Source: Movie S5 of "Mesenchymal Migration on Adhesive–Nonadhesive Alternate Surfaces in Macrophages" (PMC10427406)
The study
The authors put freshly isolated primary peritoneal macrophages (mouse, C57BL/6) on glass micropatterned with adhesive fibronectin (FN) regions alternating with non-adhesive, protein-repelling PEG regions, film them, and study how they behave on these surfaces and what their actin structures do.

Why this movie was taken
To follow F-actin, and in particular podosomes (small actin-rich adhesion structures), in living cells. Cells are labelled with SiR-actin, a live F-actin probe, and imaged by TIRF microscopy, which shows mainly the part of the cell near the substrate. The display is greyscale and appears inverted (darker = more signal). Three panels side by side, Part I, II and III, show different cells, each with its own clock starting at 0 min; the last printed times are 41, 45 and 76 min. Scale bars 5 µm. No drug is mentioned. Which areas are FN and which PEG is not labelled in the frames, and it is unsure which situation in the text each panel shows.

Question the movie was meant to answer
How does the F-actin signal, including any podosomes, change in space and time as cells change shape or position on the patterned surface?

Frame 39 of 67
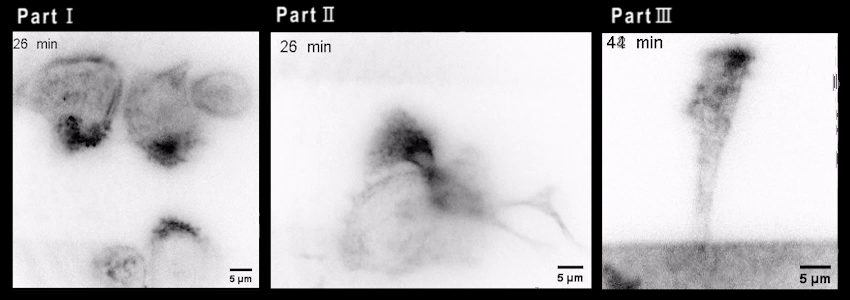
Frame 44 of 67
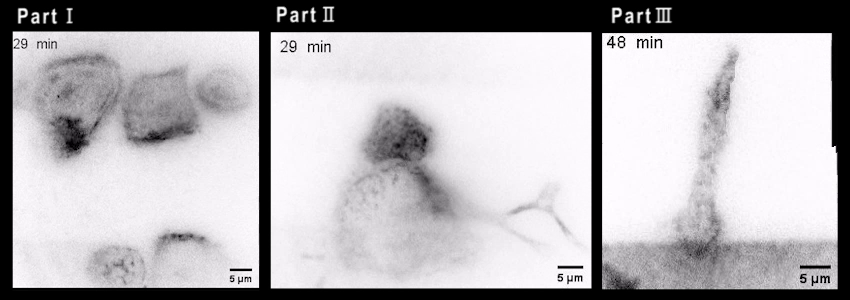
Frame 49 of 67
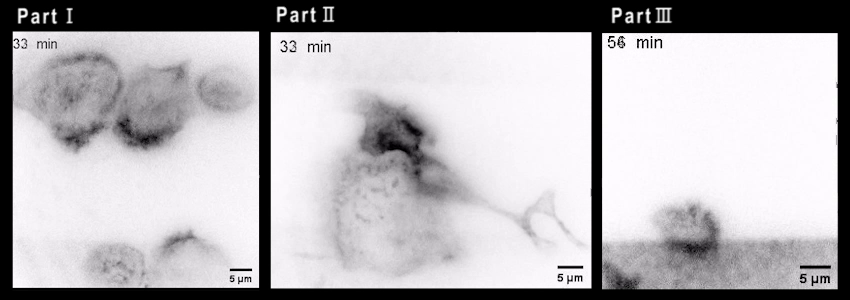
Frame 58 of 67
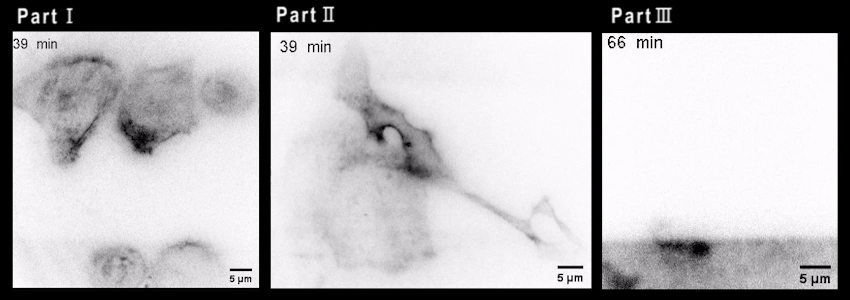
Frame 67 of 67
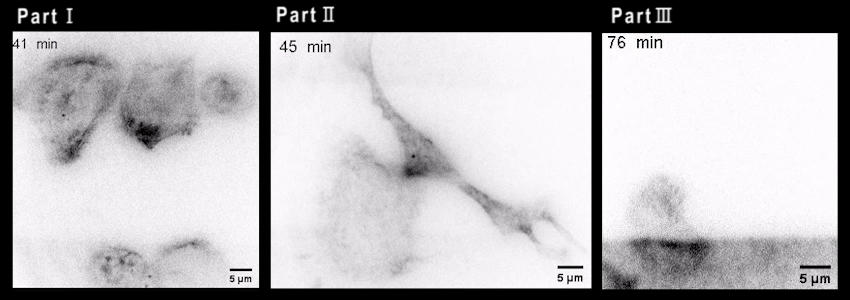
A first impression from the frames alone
The re-emerging lobe shows basal signal some distance from the border, with a paler strip between, repeating the early dense-head, pale-stalk layout. By 74-76 min the new lobe has its signal beyond the border, with a paler strip between it and the border actin band. This is a small version of the dense head on a pale stalk seen at the start. The cell may arch over the strip next to the border and touch down further out. If so, the pale stalk is partly membrane height in TIRF and not simply low actin, and the head is a distal contact pad over a probably non-adhesive zone. A true actin-poor neck would look the same.

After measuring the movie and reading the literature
Pale neck behind bright tip; arching not shown
In one macrophage pushing a second time onto a non-stick surface, a bright tip again sits beyond a paler strip, but the lobe was first seen joined to the border and the strip deepened only later, so this single event does not support arching, although the height of the cell was never measured.

The test this idea needs, membrane height along the neck, cannot be run: the movie has one actin channel in TIRF, which cannot separate low actin from a small lift. What follows is one lobe in one cell at about 2-min resolution.

The macrophage in Part III stands on fibronectin and reaches over a border onto PEG (Fig 3B). It begins with a dense head on a pale stalk, retracts, and from about frame 58 pushes out a second lobe. The reader's description holds in 3 of 3 late frames. At frames 65-67 the lobe is brightest 5.0-5.6 µm from the border, and a strip at 0.8-1.3 µm has 0.47-0.49 of that signal. Border glow is lower than the strip and cannot create it.

An initial arch predicts a separate patch with a gap behind it. By frames 59-60 the signal is joined to the border, at 51-62 grey levels over 0.5-1.8 µm, and the strip deepens later, from 0.77-0.83 at frames 60-63 to 0.48 at frame 65. The same strip was also bright while the cell retracted at frames 46-50, and the paper's fixed cells have actin puncta up to the border.

Several measurements go the other way. At frame 58 the first faint gain is 1.5-2 µm out, with almost none at the border. Net of glow, frame 60 still rises outward. A near-border minimum of 0.54-0.67 also appears at frames 51-54, while the lobe withdraws, so advance of the front is not the only circumstance that gives a strip. In frames 1-7 stalk and head brighten together, which may be focus or depth; only later (frames 7-22 and 31-43) does the head change without the stalk.

On balance I favour an F-actin-rich front leaving an actin-poor neck, at about 65%. It fits podosomes forming in front and disassembling behind in related cells (PMC3037472; PMC3423073) and the microtubule-rich, actin-poor neck in Fig 2A. The disassembly itself is inferred. The authors argued against suspension over PEG with SEM and pushing tests, but neither resolves a gap of 100 nm or so. A late lift stays open at about 15% and an initial arch at about 12%.

The other movies opened are DIC and cannot decide. The second lobe is not in the paper's figure; what is new is small.

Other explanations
1. Initial arch over the border strip with landing further out (the first reader's idea): about 12%. For: real strip in 3 of 3 late frames; near-border minimum also at frames 51-54; first faint gain at 1.5-2 µm at frame 58. Against: signal joined to the border by the next step (frames 59-60), bright near-border zone at frames 46-50, and the paper's SEM statement of contact "without interspaces". SEM is of fixed, dried cells from above and cannot exclude sub-200 nm gaps.

2. The neck lifts slightly later, under tension, on top of actin loss: about 15%. For: late timing; recurs during retraction. Against: nothing measured here. Stalk edges (6-12 px) are no blurrier than the head's (10-15 px, one outlier 42), but this is insensitive to lifts within the TIRF depth.

3. Display or optical artefact: about 8%. Border glow adds light and would hide a strip rather than make one, and drift was corrected. Focus change remains possible for the joint brightening in frames 1-7.

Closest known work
Nearest opened outside the source: PMC3037472. In migrating dendritic cells, macrophages and osteoclasts new podosomes form at the front of a cluster while those at the back disassemble. Same front-moving layout; no PEG border and no height question. 
PMC10427406 (source, opened): same cell and head-stalk layout (Fig 3B), actin-poor neck (Fig 2A); no second lobe. 
PMC3423073 (opened): microglia carry podosomes mostly in the front lamella (96% of puncta-bearing signal localised there by the authors' count), on uniform glass. 
PMC3206032 (title and opening only): ventral F-actin waves followed by integrin engagement. 
Searches for arching over non-adhesive strips or interference reflection of macrophage necks gave nothing close. 
Left as new: only that one retracted cell re-extends with the same layout, the strip deepening after the lobe appears.

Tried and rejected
Head brightness varying over a constant stalk as evidence for actin alone: weakened on re-reading, because both brighten together in frames 1-7. Edge sharpness as a height test: inconclusive. Texture of stalk against head (about 0.09-0.21 against 0.07-0.14): dominated by noise at low signal, not used. Profiles without sub-pixel border and glow controls: replaced. DIC movies as controls: no actin or height readout.

